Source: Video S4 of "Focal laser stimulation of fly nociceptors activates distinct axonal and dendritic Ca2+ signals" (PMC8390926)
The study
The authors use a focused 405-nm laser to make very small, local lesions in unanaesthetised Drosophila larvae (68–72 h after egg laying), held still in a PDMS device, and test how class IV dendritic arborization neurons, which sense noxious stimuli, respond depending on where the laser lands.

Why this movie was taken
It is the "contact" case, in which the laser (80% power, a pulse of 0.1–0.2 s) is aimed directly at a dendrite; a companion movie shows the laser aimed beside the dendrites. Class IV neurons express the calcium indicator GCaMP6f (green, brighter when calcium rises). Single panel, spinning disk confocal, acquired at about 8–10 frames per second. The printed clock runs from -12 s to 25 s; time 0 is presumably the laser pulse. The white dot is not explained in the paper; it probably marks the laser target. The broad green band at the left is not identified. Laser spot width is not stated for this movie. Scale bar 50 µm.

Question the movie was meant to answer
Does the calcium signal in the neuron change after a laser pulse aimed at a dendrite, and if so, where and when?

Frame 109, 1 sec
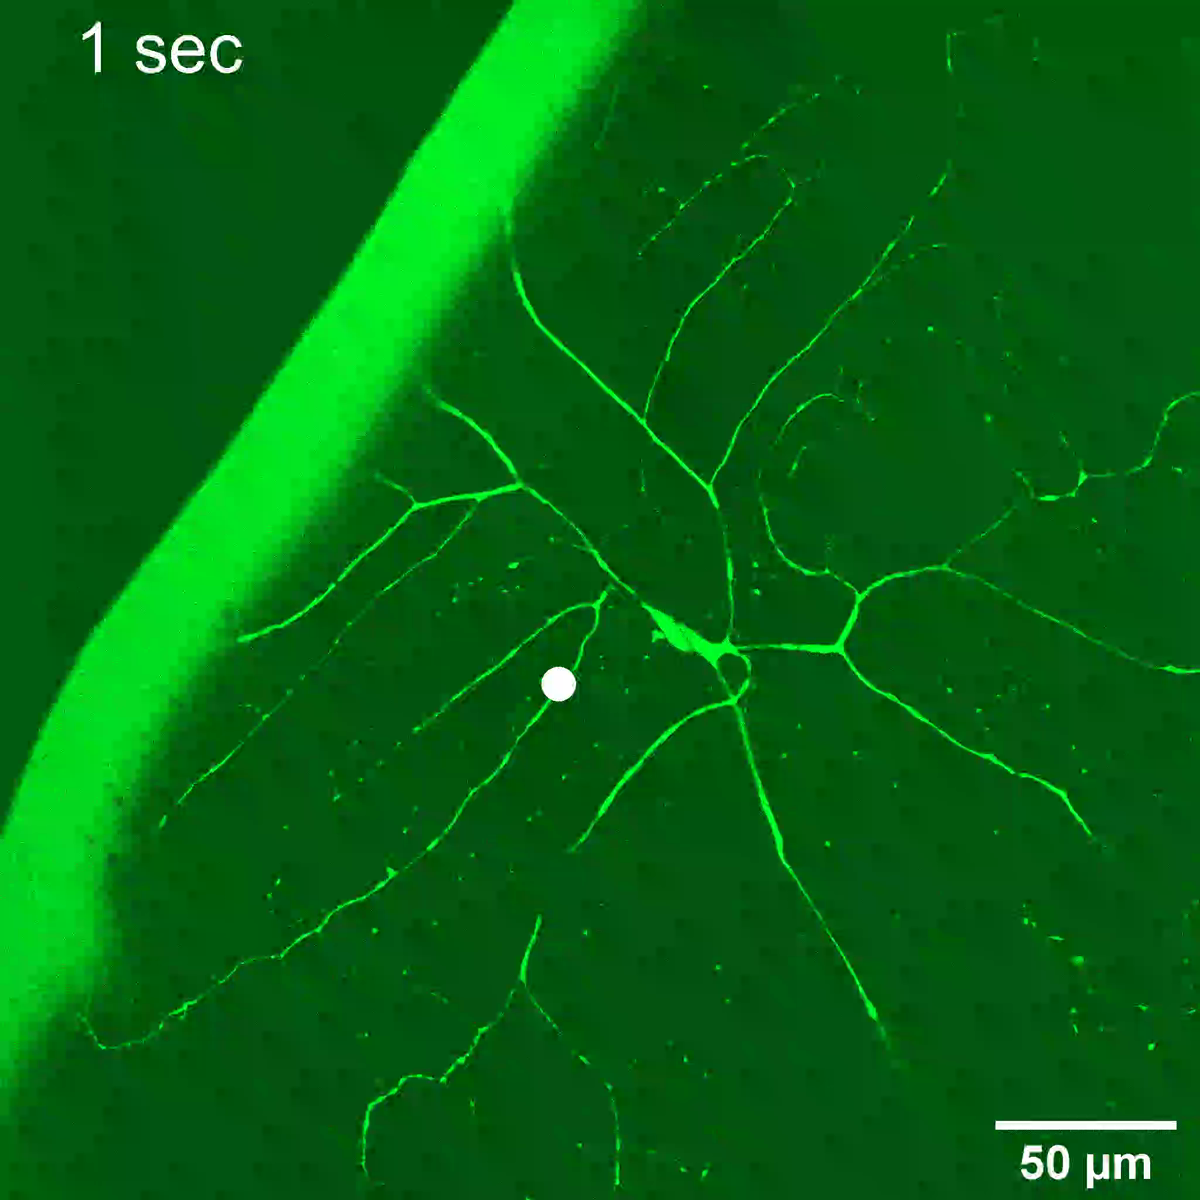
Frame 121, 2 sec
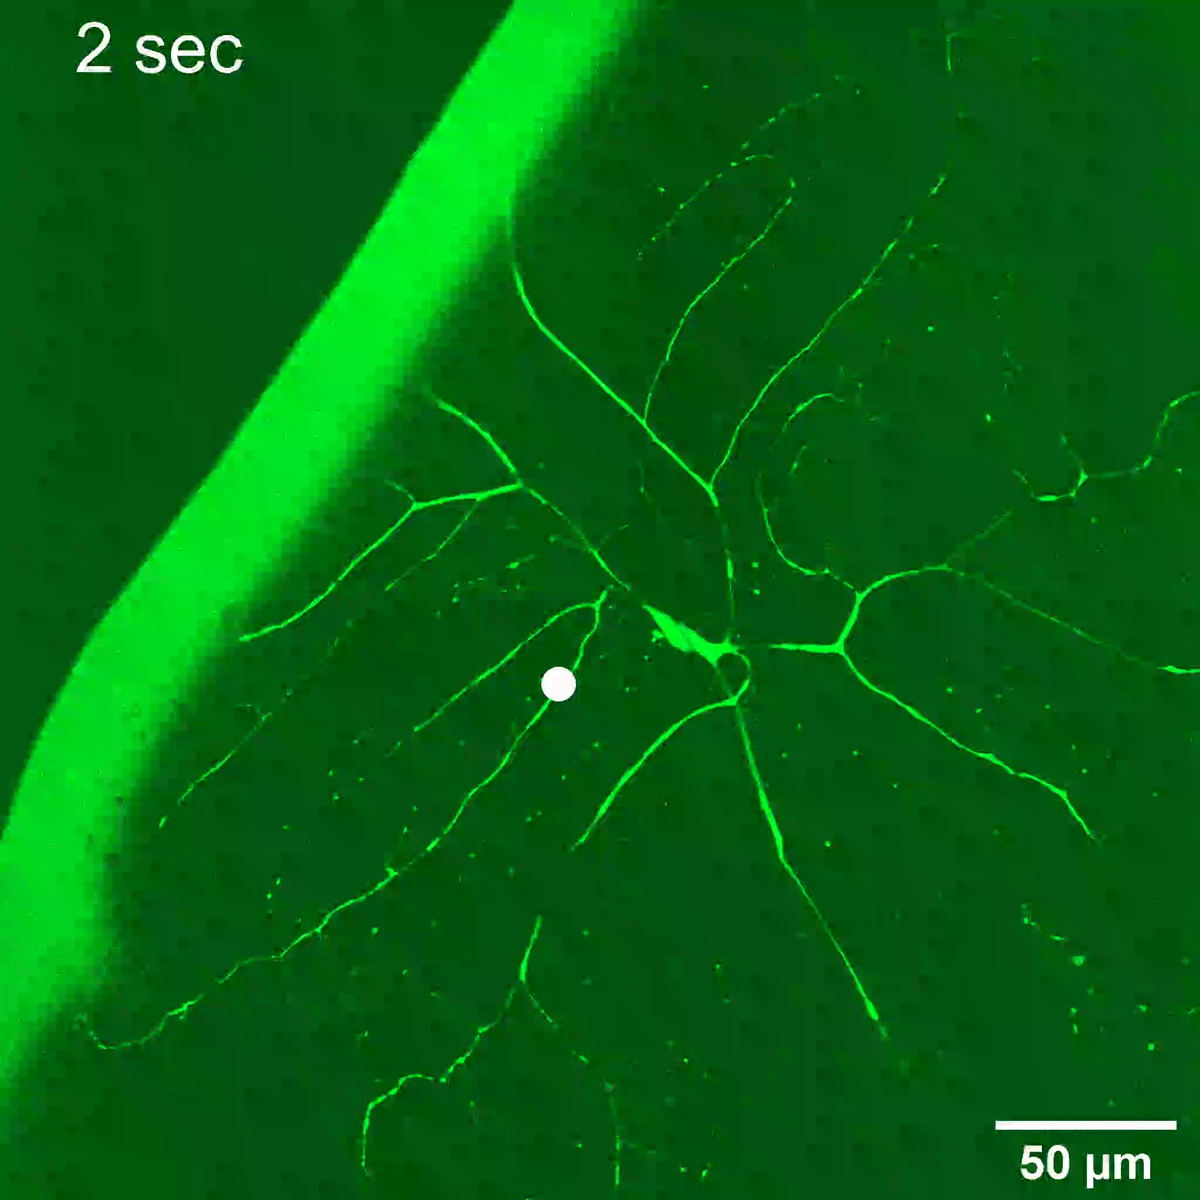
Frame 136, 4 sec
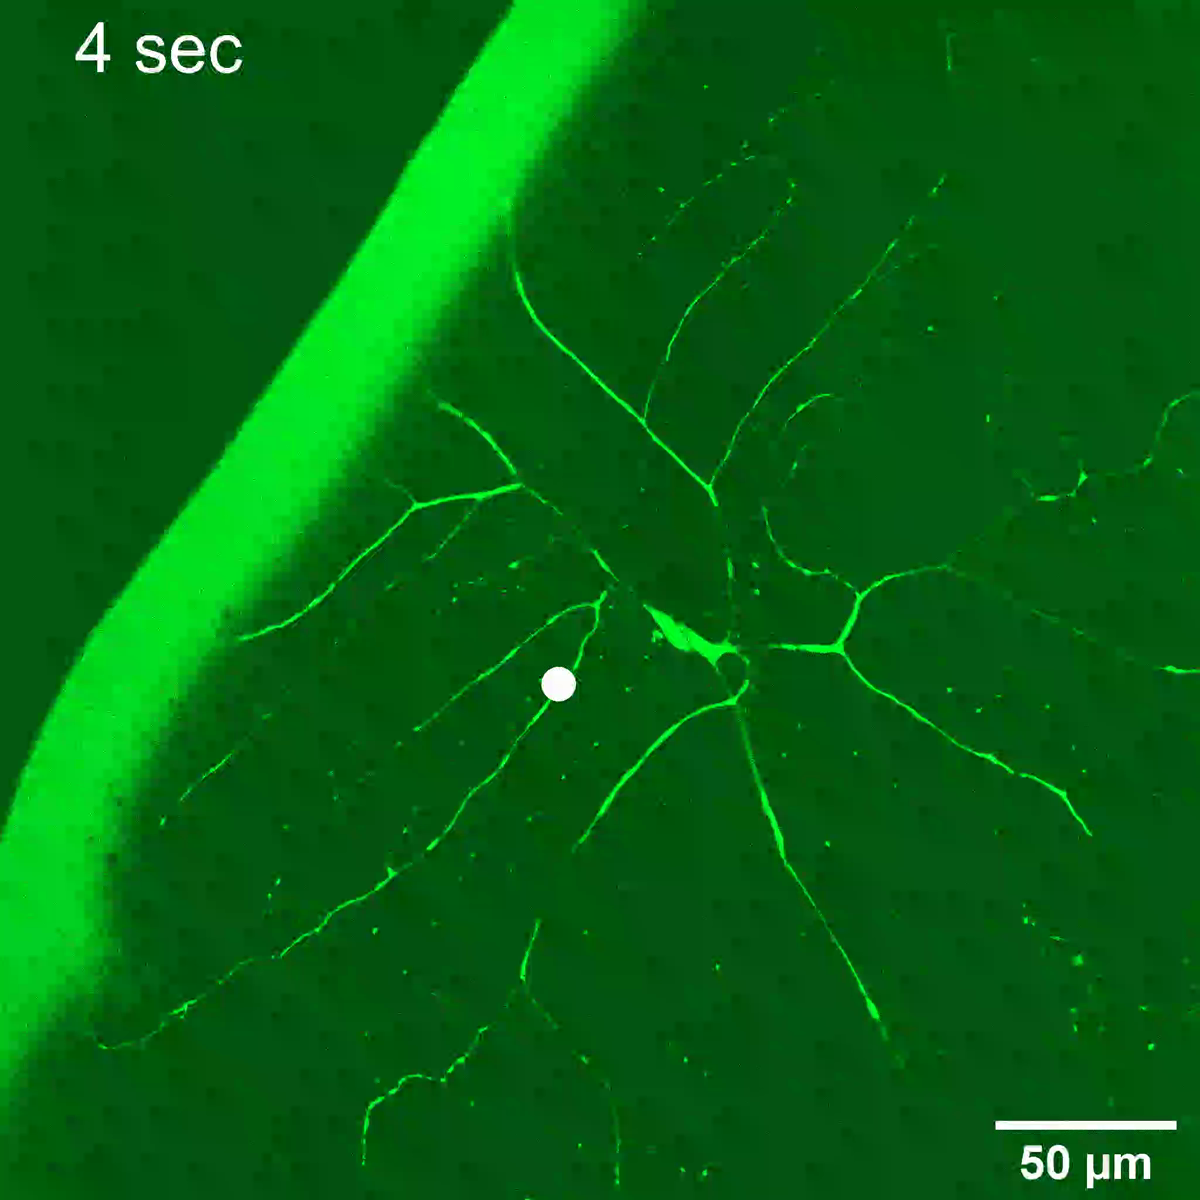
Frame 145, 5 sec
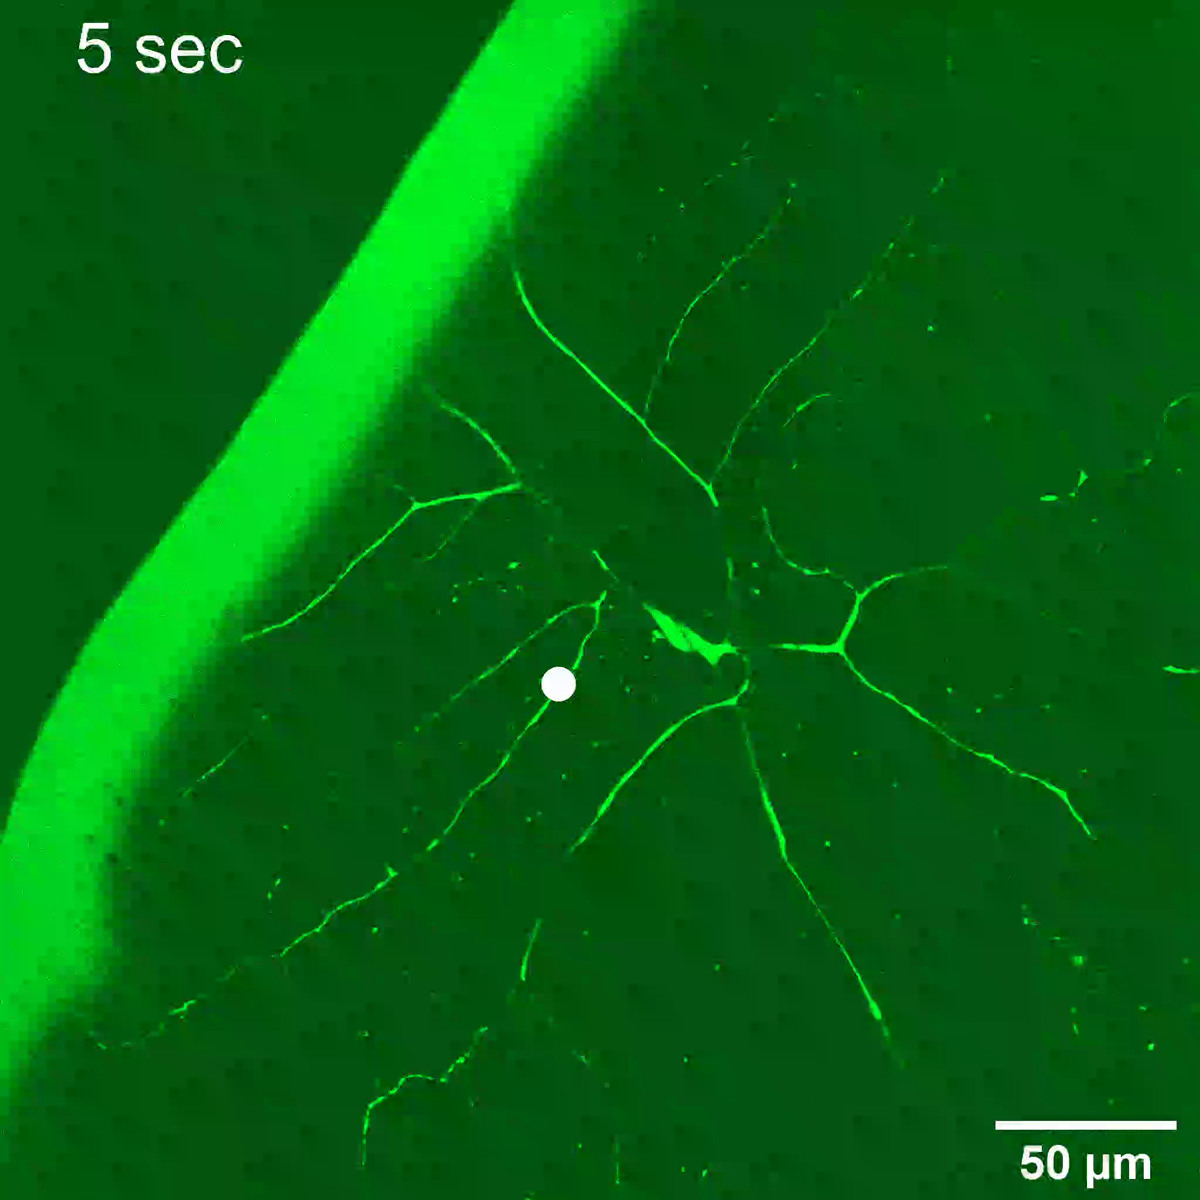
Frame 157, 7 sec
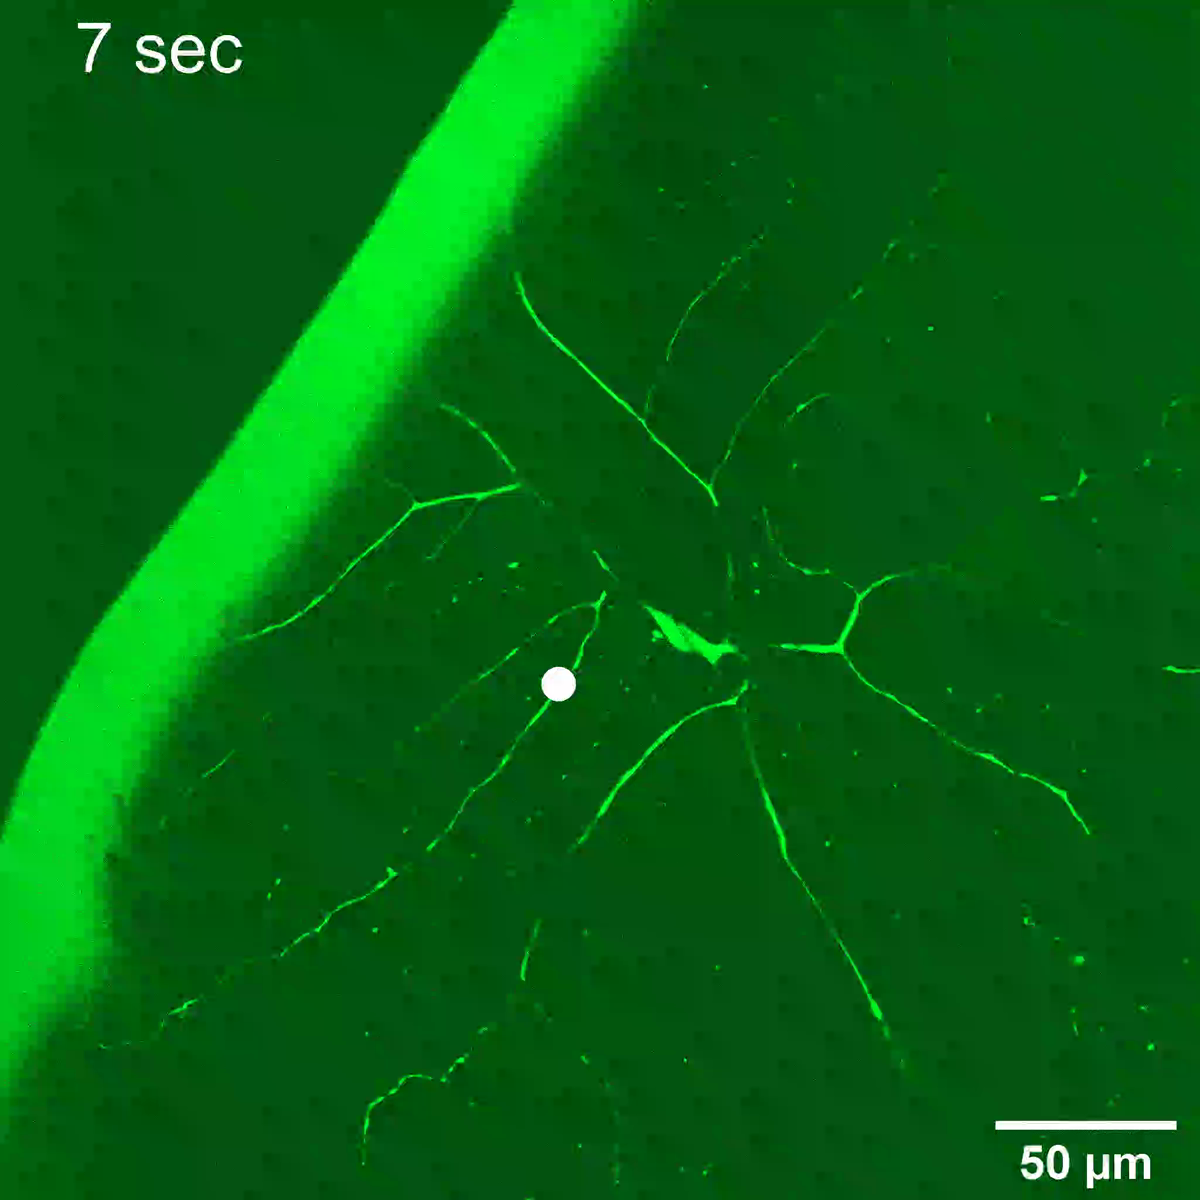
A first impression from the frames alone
Calcium stays raised in the wounded branch, highest near the wound and lower toward the tip. Seen: the frames from about 14 s to 25 s show the targeted branch just beyond the mark almost as strong as at 1 s, while its far end breaks up and its thin sibling nearly disappears. My notes put the 25 s levels at about 85% of the 1 s brightness near the mark, a quarter at the far end and a tenth in the sibling. Baseline matters too: this branch was almost invisible at rest. Inference: a global voltage response that recovers everywhere except around the lesion suggests a second, local process. This could be a slow leak through damaged membrane, locally held-open channels, or damaged pumps or mitochondria. The wound would then carry a position signal that outlasts the whole-cell alarm. A lasting laser effect on the indicator near the focus is a real alternative.

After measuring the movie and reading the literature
Calcium signal lingers in one laser-hit dendrite branch
In the one neuron where this could be tested, a laser hit on a single dendrite branch made the calcium signal jump everywhere, and 25 seconds later it had mostly faded in thin unhit branches but stayed high in the hit branch, most of all near the wound.

What is untested comes first. The effect rests on one hit branch, in one cell, in one movie. No calcium-insensitive marker, calcium-free control or raw linear data was available, and none of the five other movies repeats a clean hit on a single dendrite.

Within that limit the observation holds. A 405-nm pulse onto one dendrite of a class IV nociceptor makes the calcium signal rise through the whole arbor together. At 1 s the hit branch and its sibling from the same fork are equally bright. By 23-25 s the sibling has kept 10% of its rise; the hit branch has kept 81% over the first ~28 um traced beyond the mark, about half out to ~85 um and 11-39% further out, and the soma-side stub 56%. Among points matched for strong evoked brightness and low resting signal, median retention is 0.56 in the hit branch and 0.02 elsewhere. Drift is under 0.4 px.

Some measurements pull the other way. The fall with distance is bumpy. Thick unhit segments with high resting signal keep up to 0.43, overlapping the hit branch beyond ~25 um. Weak points on the hit branch keep almost nothing, 0.04-0.09. The display has a dark cut-off and heavy compression, so the ratios are not calcium concentrations. In S6, an 80% soma hit, two nearby main dendrites linger but a third does not, and pooled medians are near zero; S5, a 40% hit, shows no residue.

A direct effect of light on the indicator is unlikely. The branch is dark just after the flash, rises with the rest, and the nearby sibling clears. In S3 the laser landed about 6 um beside this same branch, which did not change; as that pulse evoked no rise there, it does not test clearance.

At 9-14 s most of the branch is still high out to ~87 um, and later loss is greater towards the tip. That looks like retention along the branch and not a plume growing from the wound. A leaking or cut membrane, open channels or weak extrusion would all fit; nothing here separates them, and the mark hides whether the branch was cut.

The paper does not report this. Its traces for this cell come from an unhit dendrite and the axon, both decaying; Fig. S3 shows lasting pooled dendritic signal without location. The nearest paper I opened, PMC11379402, cut dendrites of the same neurons and found no wound-site entry separable from the spreading wave. Left as new is the hit-against-sibling difference in one cell: a new case of a known kind, testable in the authors' raw data.

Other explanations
1. Laser effect on GCaMP: ~0.05. Against: branch dark just after the flash (102-104) and rising with the rest; sibling 16-24 um from the mark clears; the paper reports bleaching, not gain, at the focus; diffusion of a photoproduct over ~80 um within a second is not plausible (inference); no trace ~6 um away in S3. Not closed: no co-marker.
2. Display cut-off, compression, or calibre/expression: ~0.15 as the whole effect. For: a dark cut-off removes weak branches and exaggerates ratios; thick high-baseline unhit branches also linger (0.40-0.43). Against: matched low-baseline points differ 0.56 to 0.02; the paper's own dF/F traces of an unhit dendrite and the axon in this cell fall close to baseline by ~25 s (Fig. 2D).
3. Focus or tissue lift at the branch: ~0.05. In-plane drift <=0.35 px; small local axial change not excluded.
4. Ordinary branch-to-branch variability in clearance: ~0.1; one branch cannot exclude it, although no other low-baseline window passes 0.31.
5. Severed fragment cut off from the soma's repolarisation: a possible mechanism within the best explanation; the retained soma-side stub (0.56) speaks against it as the whole story.

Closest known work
PMC11379402 (opened, passages read) is nearest: UV-laser severing of class IV (ddaC) dendrites with GCaMP6f raises calcium in soma and dendrites, 4-5 fold in 10-15 s, with L- and T-type channels required for the influx. Same cell type, sensor and injury kind. It measures the soma and reports no distinct calcium entry at the wound separable from the spreading wave, which does not favour a wound-site leak. Left as new: hit branch against sibling over 25 s, in one cell. Its introduction cites local calcium at axon wounds.
PMC8390926 (source, opened): pooled lasting dendritic signal, no location.
Not opened, search abstracts only: PMC4786431 (heat-evoked class IV dendritic calcium), PMC8706492 (axotomy calcium review), PMC4575167 (GCaMP green-to-red photoconversion).

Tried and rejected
A calcium front spreading from the wound: none seen, the branch is raised along its length by 1 s. Radial dependence in unhit branches: matched low-baseline points 30-150 um away have median retention near 0; few such points lie nearer than 30 um, where the sibling is the main test. Retention maps in S1 spoiled by movement. The re-brightening at ~6-9 s is shared by several branches and matches the shoulder in the paper's dendrite trace, so it is not a wound effect. First S3 registration (8.5, 14 px) covered the wide field and was dominated by the broad band; a soma-centred one gave 49.75, -7 px from three windows, and the S3 branch position depends on it because the branch itself is invisible there. Absolute S3 values are offset (-3.5), so only the change (0.01) was used. Late values below baseline in S6 suggest bleaching or a focus shift, which weakens its ratios.

